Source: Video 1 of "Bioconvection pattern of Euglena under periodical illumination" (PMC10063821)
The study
The authors place a suspension of the swimming, light-sensitive microorganism Euglena gracilis in a shallow closed chamber, light it uniformly from below with an intensity that switches periodically, and film how the cells are distributed. Switching periods of 8 to 200 s were tested.

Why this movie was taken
It most likely shows the longest period, 200 s (150 s bright at 3000 lx, 50 s dark at 0 lx, repeated). The file has no descriptive caption, so this match rests on file order, the length of the recording and the text. The culture (1.0 × 10^6 cells/mL, kept in the dark for 1 h beforehand) fills a round hole 40 mm wide and 3 mm deep in a silicone sheet between two glass plates. Camera snapshots, no fluorescent marker; green is the cells themselves, deeper green meaning more cells. Single panel. Printed clock hours:minutes:seconds, 00:00:00 to 02:46:20; scale bar 5 mm.

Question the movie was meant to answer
How does the distribution of cells across the chamber change, within each light-dark cycle and over many cycles?

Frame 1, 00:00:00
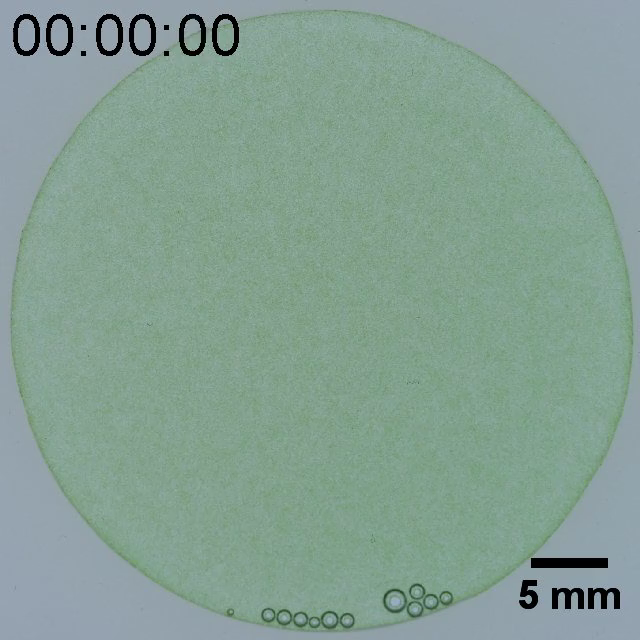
The chamber holds roughly four million *Euglena gracilis*, single-celled swimmers that are slightly denser than water. Each cell pulls itself forward with one emergent flagellum. From other work, a light sensor at the flagellar base, containing the photoactivated adenylyl cyclase PAC, makes cAMP and alters the flagellar beat. As the cell rolls, this steers it toward weak light and away from strong light. In darkness, the cells tend to swim upward by negative gravitaxis.

Strong light from below should therefore drive the cells to the top. A crowded upper layer is heavier than the fluid beneath it, so it can sink in plumes while cells outside the plumes swim back up: this is bioconvection. In *Euglena*, sideways responses to light are also thought to gather cells into local patches. Switching the light on and off tests how quickly this collective state builds, decays and perhaps carries over between cycles.

At present the population is unpatterned. Its chlorophyll-bearing cells tint the chamber almost evenly, with only faint, fine mottling and no dense spots or cleared areas, as expected of a well-mixed, dark-kept culture. The slightly deeper rim could be cells at the wall or an edge effect. This view sums cells through the depth, so a uniform layer already at the top would look the same.

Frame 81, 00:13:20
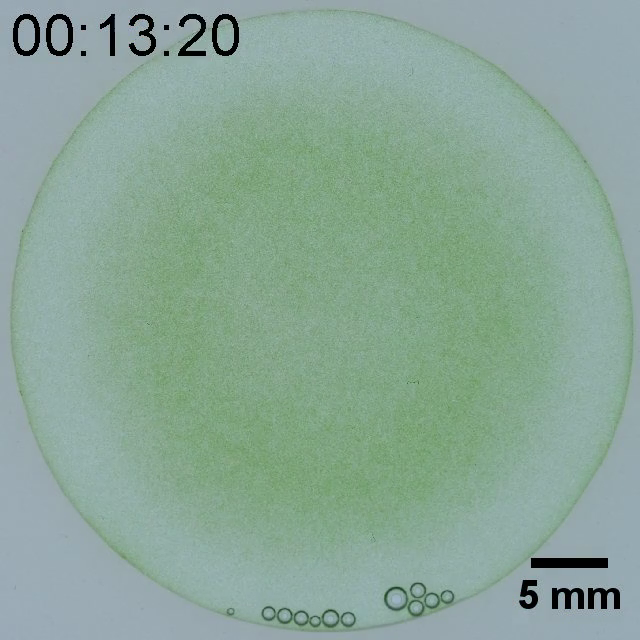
The population repeatedly assembles into bioconvection plumes and disperses again, while its overall distribution shifts inward. The light state is visible: red-lit views recur for about 50 s in each 200 s cycle and match the dark phases, since red light alone does not trigger *Euglena* responses in other work (PMC11588070). Still unpatterned late in the first light phase (00:02:00), the cells form a first faint mottle of plumes only in darkness (00:02:40), and lose it as light returns. From the second cycle, about 150 dense-cored, haloed spots build in light by 00:04:40, spaced nearly 3 mm apart, close to the chamber depth, as expected of crowded cells sinking at the cores and rising between them. Darkness blurs them within 40 s, and only faint patches remain at 00:06:40, about 15 s after light returns; the spots have regrouped by 00:08:40. Loss of the light-driven upward bias probably stalls the plumes, letting swimming erase them.

That erasure is only local: the margin depleted at 00:06:40 is wider at 00:13:20, leaving a broad central population with a slightly paler middle. Darkness lasts too briefly for cells to refill it. Sideways light responses or wall-driven flow could push them inward. At 00:11:20 central spots were fragmented while outer ones stayed compact, so assembly is no longer uniform.

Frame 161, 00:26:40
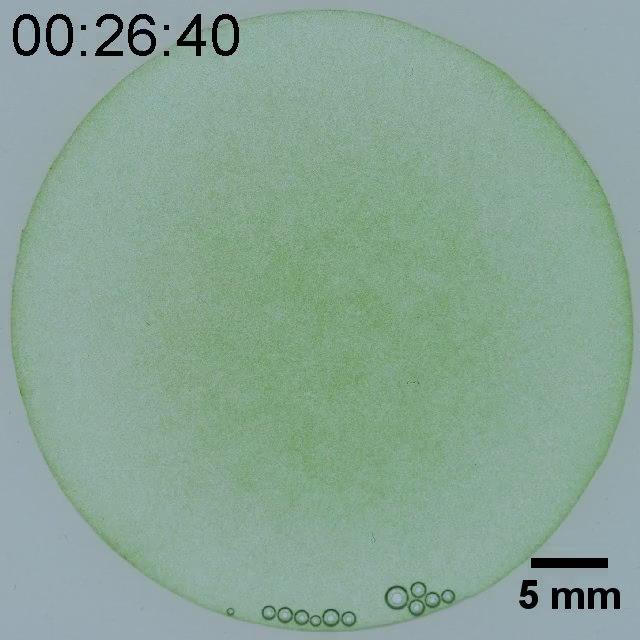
The population is losing its ability to sustain bioconvection plumes in light, although darkness still briefly releases them. At 00:15:20 compact, dense-cored spots survive mainly around the outer part of the central population, while the middle holds only weak patches. The matched late-light stages make the decline clear: 00:08:40 had many spots, 00:15:20 fewer, 00:22:00 almost none, and 00:25:20 a single dense one. Light is therefore not sufficient for strong plumes.

After each of these light phases, plumes multiply or sharpen 20–40 s into darkness: dozens fill the array at 00:16:00, a faint set appears at 00:22:40 and a clearer one at 00:26:00, all fading before or soon after light returns. The upper layer is thus probably still crowded enough to overturn once strong light is removed. In other work strong blue light makes many *Euglena* rotate on the spot and straight swimming resumes when it ends (PMC5325543); such a response could hold plumes back in light, but single cells are not resolved here.

Simple dilution is an unlikely cause, because the pale middle of 00:13:20 has filled in and now holds about a fifth more cells. The depleted margin regains only a little of its loss, with slightly more cells at the wall, so the population spreads from a diffuse central maximum rather than returning to uniformity.

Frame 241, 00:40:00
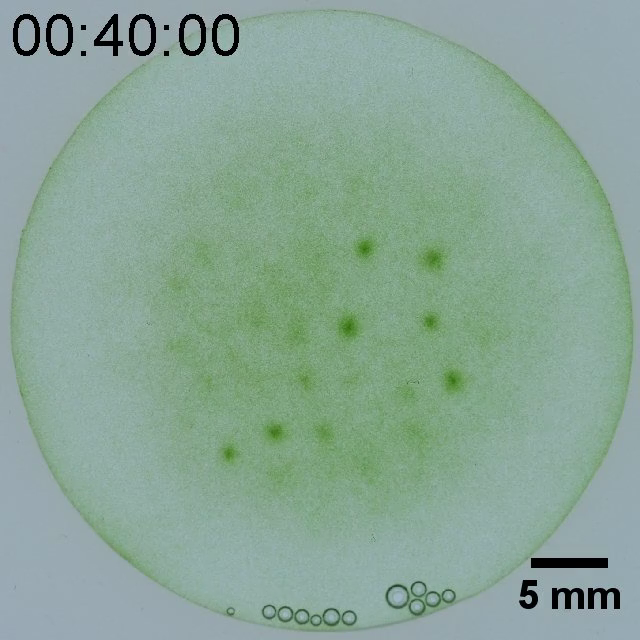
The population has recovered strong bioconvection in light, so the earlier weakening was temporary. At matched late-light stages, about ten isolated spots at 00:28:40 become more than thirty by 00:35:20. Many have broad halos, and the fluid between them is paler, so plumes are drawing in neighbouring cells. Darkness still adds a brief burst: at 00:29:20, under red light, many more plumes fill the area than stood in the light 40 s before, then fade as light returns.

The sparse spots change places between 00:28:40 and 00:31:20, but most strong ones keep their sites from 00:35:20 to 00:38:00, across a dark phase. At 00:40:00, about 20 s after light returns, several plumes already stand at their old sites. Fifty seconds of darkness probably leaves enough crowded cells to seed the next plume there. The one remnant at 00:33:20 likewise lies where the largest plume appears next.

Cells have also withdrawn from the outer zone again, apart from a thin band at the wall. Central crowding may have restored plume strength by passing a density threshold, although renewed light responsiveness could also explain it.

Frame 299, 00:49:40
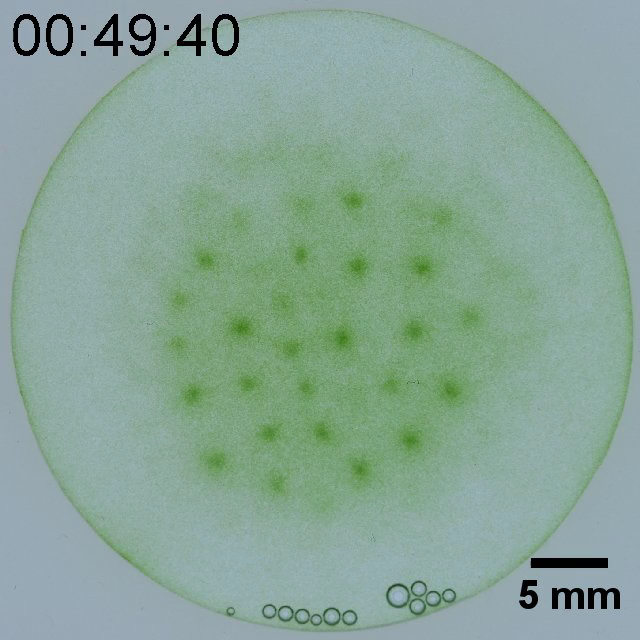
The population now maintains a stable bioconvection array that survives repeated light-dark cycles. The strongest remnants at 00:40:00 become some of the largest plumes by 00:41:40, supporting the idea that leftover crowding seeds the next round. At 00:44:40 and 00:48:00, exactly one period apart, most large plumes occupy the same sites, while small ones between them and at the edge of the array appear, move or vanish. Large plumes probably persist because their inflow keeps recruiting cells, whereas small ones compete for the same supply.

Red-lit views show the remnants directly: cores still stand at 00:49:20, about 40 s into darkness. At 00:49:40, as light returns, the broad halos have dissolved into the pale gaps, but more than 20 cores remain. Cells swimming at 0.06–0.09 mm/s, speeds known from other work (PMC5199022), could cross these gaps in 50 s of darkness; the denser cores take longer to empty. The cores outnumber those at 00:40:00, although that view came later in light, after some 20 s for regathering. Site memory has therefore strengthened since then.

The outer zone stays depleted, so the inward gathering outlasts the plume cycle.

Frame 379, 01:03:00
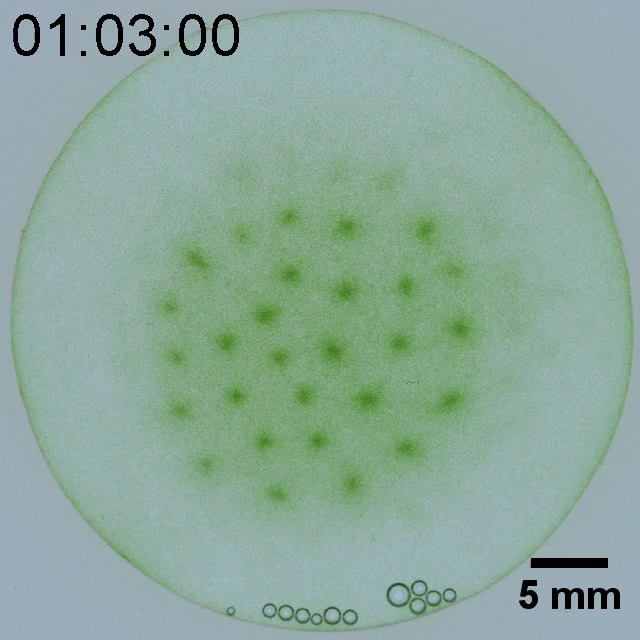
The plume array has settled into a repeating breathing cycle, and its sites now look like a memory carried by the cells. About 60 s into light (00:54:00, 01:00:40) plumes are compact and round; near the end of light (00:52:00, 00:58:40) they are broad, often bent or elongated, with nearly emptied gaps. Inflow probably keeps recruiting cells until large plumes begin to stretch or fuse. Darkness cuts this short: halos disperse, dense cores survive, and the elongated plumes of 00:58:40 mostly re-form as single round ones by 01:00:40, while some small neighbours vanish.

From 00:49:40 to 01:03:00, four periods apart and both within seconds of light returning, most cores persist, yet much of the array has drifted roughly 1 mm in a similar direction. So "the same sites" holds only from cycle to cycle: plumes are not pinned to chamber defects, which favours seeding by leftover cells. Weak circulation or slight tilt could cause the drift. The outer zone stays depleted.

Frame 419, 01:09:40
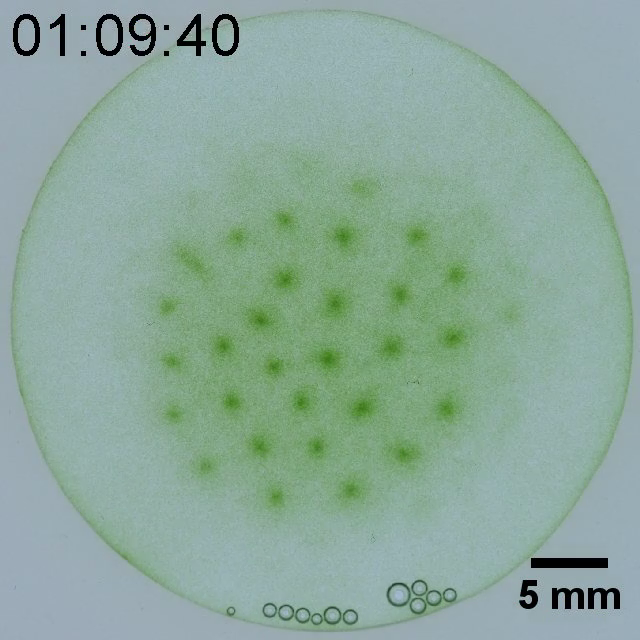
The plume array is now a nearly constant set of aggregates that carry their sites through darkness but mostly lose their shapes. Across two light-dark cycles, nearly every large round plume at 01:04:00 can be followed as one bent or branched plume at 01:05:20 and a single compact remnant at 01:06:20, just after darkness, then again through 01:09:40. This favours stretching of individual plumes over the fusion I also suggested. Crowding probably makes the sinking core lengthen into a ridge, until darkness disperses its arms and leaves a short remnant to reseed it. One ridge near the array edge is an exception, fading to a coreless streak by 01:09:40.

Much of the array drifts another 0.4 mm or so, obliquely toward the bubbles and the neighbouring side wall. Small plumes appear late in light along the trailing margin, where drift may open space. Most are gone a minute into the next light phase, probably holding too few cells to survive darkness, but one weak trailing-side plume has strengthened.

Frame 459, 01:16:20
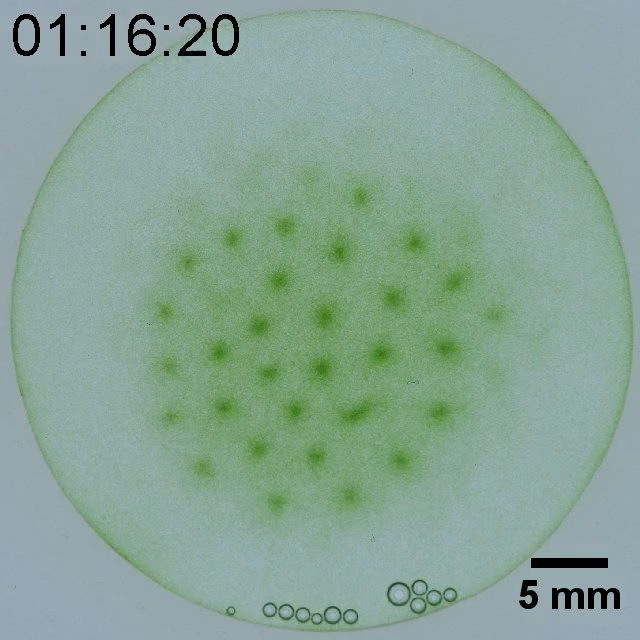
The array keeps renewing its plumes, and the cells' memory now looks more flexible than I described. The coreless streak near the array edge was not the end of that plume: it re-formed as a round plume by 01:10:40 and keeps a compact core at 01:16:20, so even a diffuse remnant can probably seed inflow. In the lower interior, another plume stretches further in each light phase and stays elongated late in darkness (01:16:00, red-lit) and just after it (01:16:20). Shape can therefore partly survive; it may be starting to divide, but it has not split.

New recruitment also occurs inside the array. A small plume appears in a wide gap and returns there next cycle, larger by late light, although no clear core marks it after darkness. Wide gaps probably leave enough unclaimed cells to start one.

Drift is uneven: central plumes move up to about 1 mm, leading-edge plumes only 0.2–0.4 mm. The leading part of the array is thus being compressed as trailing-side plumes strengthen, which argues against simple uniform transport.

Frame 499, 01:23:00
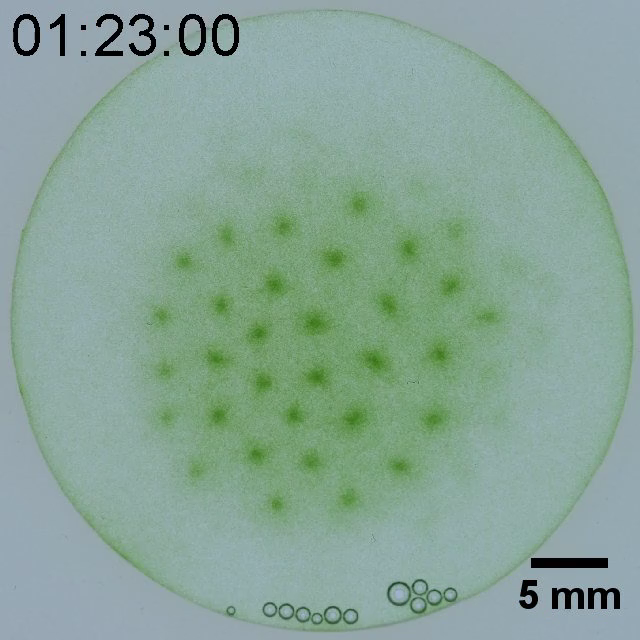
The array has turned one newcomer into an established plume, so cell memory can be acquired as well as kept. The small plume in the wide interior gap had no clear core at 01:16:20 and only a faint one by 01:19:40. It returned larger at 01:20:40, nearly matched its neighbours by late light, and now keeps a distinct core through the 50 s of darkness, seen seconds after light returns. Two cycles of inflow have probably crowded it enough to outlast dispersal. A weak trailing-edge plume now also leaves a faint remnant.

The stretched lower plume has not divided, so my suggestion that it was starting to split looks wrong. It branched strongly at 01:18:40, but re-formed as one round plume at 01:20:40 and now has one compact core. Meanwhile a neighbour became newly elongated, suggesting that stretching depends on each cycle's local inflow and spacing rather than fixed identity.

Central plumes drifted another 0.5–0.9 mm while leading-edge plumes barely moved, so the leading part keeps crowding without any established plume visibly lost.

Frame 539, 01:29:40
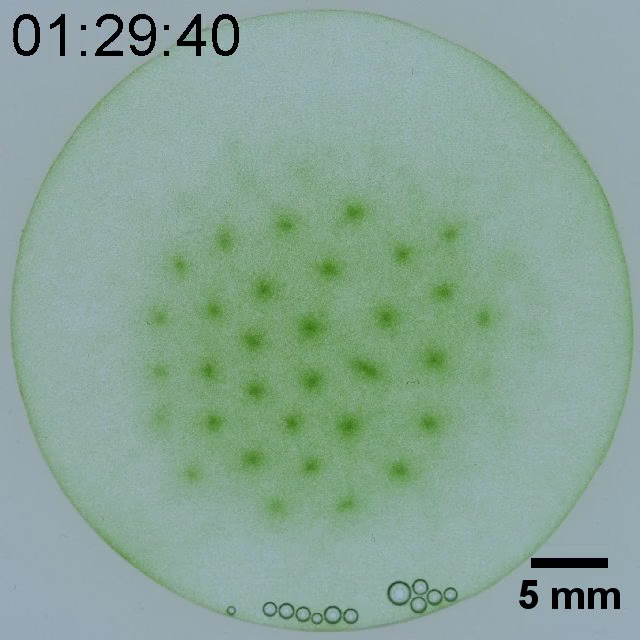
The array has kept all its established plumes and strengthened another recruit. The weak trailing-edge plume that left only a faint remnant at 01:23:00 was larger in both later light phases and now keeps a distinct core after darkness. Recruitment remains selective: four tiny plumes appeared outside the array at 01:25:20 and vanished by 01:27:20. One returned near its old site at 01:28:40 but left no clear core.

Shape is more reproducible than I suggested. The lower branched plume and several ridges became compact in darkness and round or oval once light returned, then stretched again along similar directions. Local spacing and inflow probably guide this, with little need for shape memory, although one interior ridge still leaves an elongated core. Another plume, which drifted about 0.8 mm, instead changed direction.

Many interior plumes moved 0.4–0.9 mm and leading ones 0.2–0.4 mm, so the leading part keeps crowding. Two plumes near the leading and lateral edges now leave more diffuse remnants, perhaps because they recruit fewer cells.

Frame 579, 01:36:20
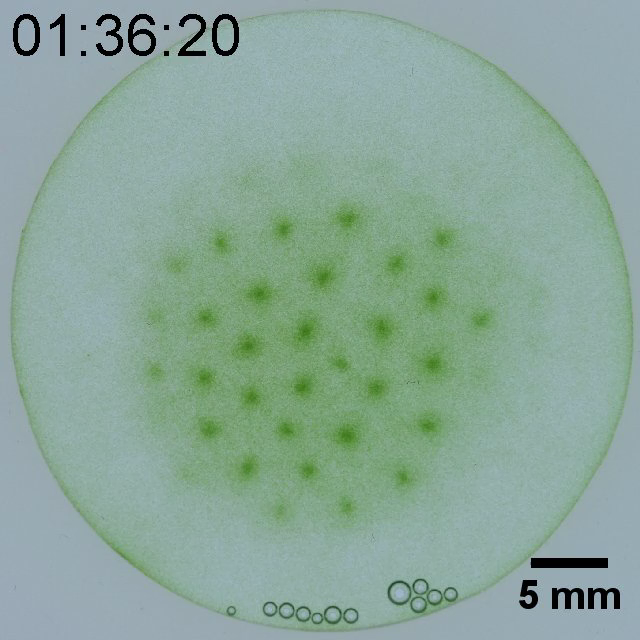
The array has now gained a plume by division, not only by recruiting a newcomer. The interior plume that left an elongated core at 01:29:40 re-formed as an oval, then lengthened by 01:32:00 into a bent ridge with its densest cells toward the two ends. By 01:33:00, seconds after the next dark phase, it left two cores about 1.8 mm apart. Each seeded its own plume at 01:34:00, and they were almost 3 mm apart by late light, near the usual spacing. Darkness probably completed the split by dispersing the weaker bridge, letting each end draw its own inflow. The smaller daughter still keeps a core at 01:36:20.

My rule that each ridge collapses to one remnant therefore has an exception. The lower branched plume stays single, so stretching alone is not sufficient.

Several plumes along one lateral edge now leave fainter remnants, and two returned much smaller at 01:34:00 before partly regrowing, consistent with weak recruitment there. Many interior plumes drift another 0.4–0.7 mm.

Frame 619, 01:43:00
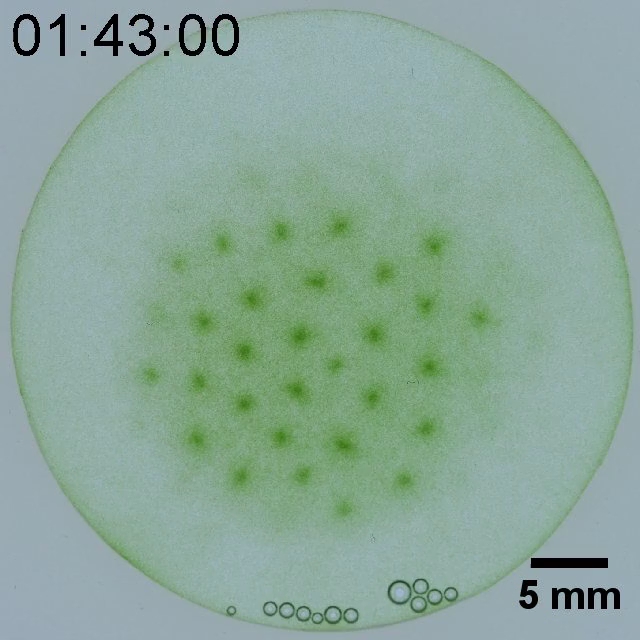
The array has kept its new division but lost two edge plumes, its first established losses since it stabilised. The smaller daughter plume rebuilds in both light phases and leaves its own core at 01:39:40 and 01:43:00. It stays small and round while larger neighbours stretch, probably because they surround it and claim most of the nearby cells.

Both losses are on the lateral edge toward which the array drifts, among plumes that had been leaving faint remnants. One never rebuilds beyond a smudge after 01:36:20; its neighbour regrows only to a spot by 01:38:40 and is a faint trace by 01:42:00, when the nearest inner plume has branched toward the vacated space. A leading-edge plume is also failing: it is smaller at 01:42:00 than at 01:38:40 and now leaves only diffuse cells. Drift probably carries these plumes toward the depleted outer zone, where fewer cells can feed them. Tiny plumes just outside the array appear late in both light phases, but none leaves a clear core.

Another interior plume may be approaching division. Oval at 01:40:40, it becomes a dumbbell by 01:42:00, but leaves one lopsided core at 01:43:00. The lower branched plume again collapses to one. Several plumes drift 0.6–1 mm.

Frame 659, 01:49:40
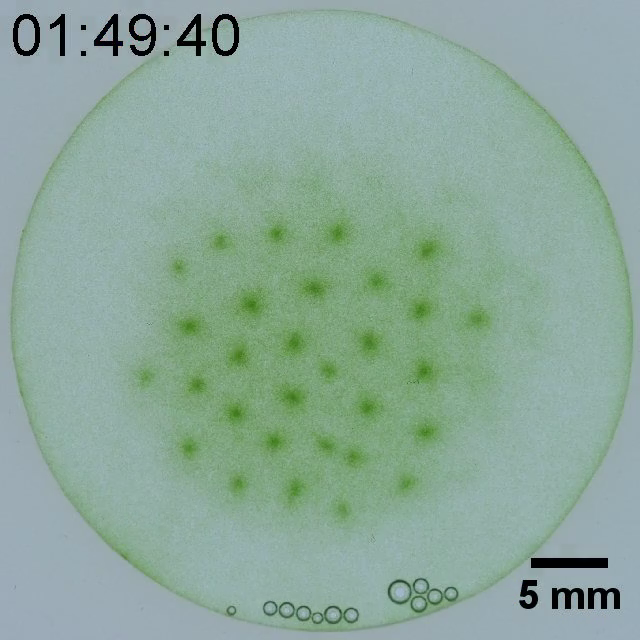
The array is now both dividing and losing plumes. The lower plume, apparently the branched one I described as staying single, stretches into a curved, two-lobed ridge at 01:45:20 but leaves one elongated core at 01:46:20. It re-forms as an oval, lengthens again by 01:48:40, and now leaves two cores about 2 mm apart. Splitting therefore took more than one cycle, probably until crowding at each end could outlast the dispersing bridge. Whether both daughters persist depends on the next light phase. The neighbouring ridge I thought might divide still collapses to one core.

The fading leading-edge plume is indeed lost: it returns only as a tiny spot at 01:45:20 and is absent by late light in the next cycle. A faint lateral plume follows the same course. Next to each vacated site, an inner plume shifts outward by about 1 mm, probably claiming cells that the lost plume once gathered. Edge loss may thus relieve crowding, while division fills space inside.

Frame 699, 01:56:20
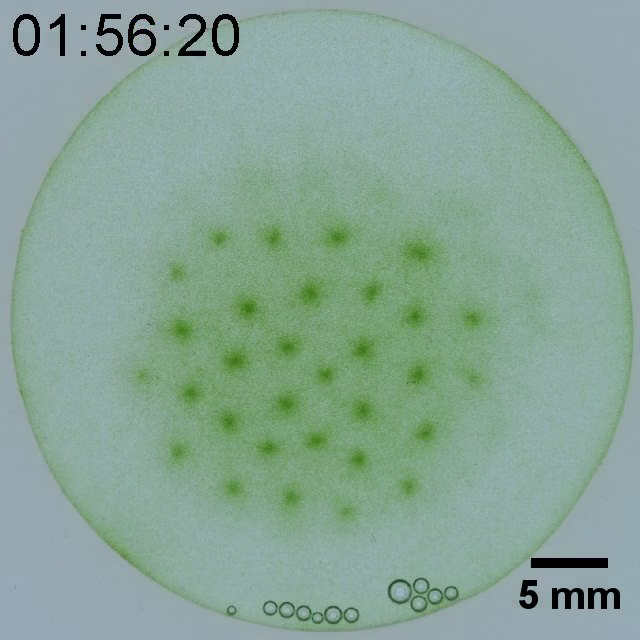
The division is now established: both daughters of the lower plume rebuild in two light phases and leave separate cores after darkness. Their cores were about 2 mm apart at 01:49:40 and are now about 3 mm apart, near the usual spacing, so each probably draws its own inflow, gaining distance as cells between them choose sides. Stretching alone again fails to split others: a strongly three-armed interior ridge at 01:52:00 leaves one core. A trailing-side plume becomes two-lobed at 01:55:20 and leaves an unusually broad core, but it has not divided.

The lateral edge on the upstream side of the drift gains a recruit. Tiny at 01:52:00, it leaves little remnant at 01:53:00, yet returns, grows by 01:55:20 and now keeps a faint core. The tiny plumes outside the trailing margin leave none. At the opposite, downstream edge, a plume with an equally diffuse remnant regrows each light phase, so a weak core does not guarantee loss.

Many interior plumes drift another 0.4–0.8 mm, and no established plume disappears.

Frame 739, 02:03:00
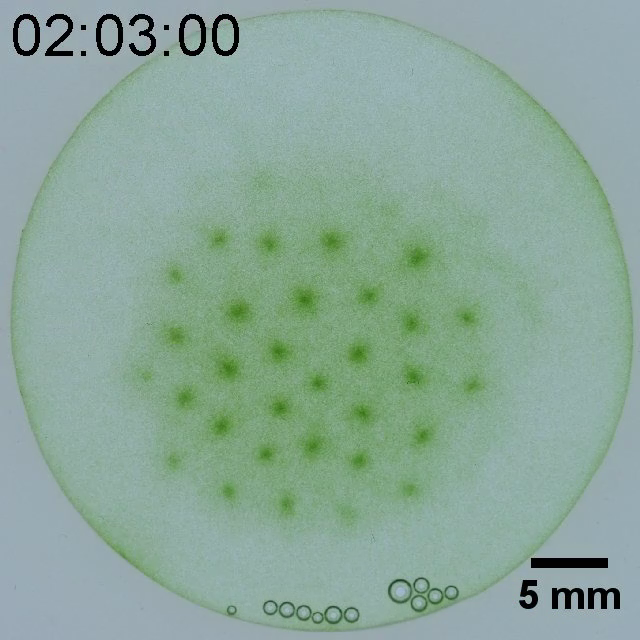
The array is holding steady: all 31 plumes I can follow at 01:56:20 still leave a remnant at 02:03:00, with no division or loss. The lateral recruit is now established. It nearly matches its neighbours by 02:02:00 and leaves a distinct core, so inflow over two more cycles has probably crowded it enough to outlast darkness.

Stretching still does not guarantee division. The trailing-side plume that left a broad core at 01:56:20 becomes three-armed in both late-light phases, yet now leaves one tighter core. One daughter of the lower plume lengthens to a narrow ridge by 02:02:00 but also collapses to one core, suggesting its middle stays crowded enough to draw the ends back.

The margin remains the weak point: two plumes on the opposite lateral edge and one on the leading edge leave fainter remnants. Outside the trailing margin, one tiny plume returns to its site and leaves a diffuse patch, perhaps the start of recruitment. Many interior plumes drift 0.3–0.8 mm.

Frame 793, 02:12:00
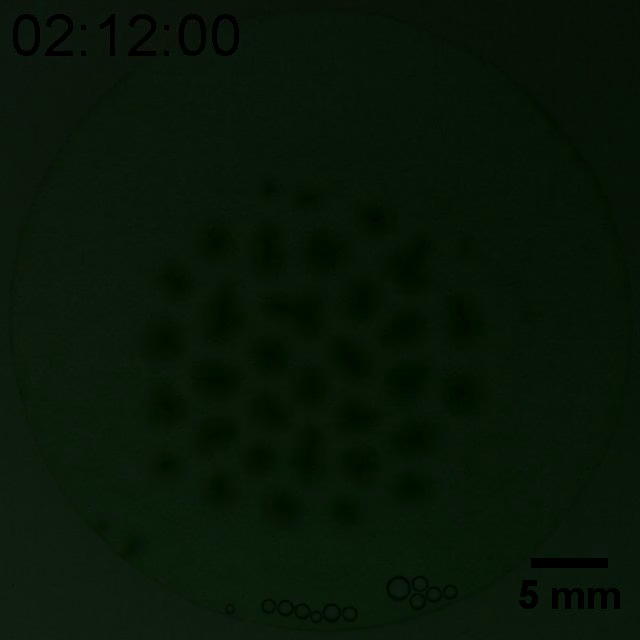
The array has lost one edge plume and strengthened a recruit. The faintest lateral-edge plume at 02:03:00 regrows only to a tiny spot by 02:04:40, then disappears by 02:10:40. Its two inner neighbours now lie about 1 mm farther outward, as after earlier losses, probably gathering the cells it once drew. The faint leading-edge and other lateral plumes survive, so a weak remnant makes loss likelier, not certain.

At the trailing margin, a plume tiny at 02:04:40 returns within about a minute of light in the next two cycles and nearly matches some established plumes by 02:12:00. Two smaller plumes beside it appear late in both cycles, vanishing between. Small aggregates also recur at the wall, where its banked cells have probably become crowded enough to sink.

Several interior plumes lengthen or branch, but none has visibly divided. The near-black current image probably catches the instant when light goes off: the view before it is bright and those after it are red-lit. Its broad plumes and emptied gaps are therefore the end state of the light phase, before darkness has had time to disperse them.

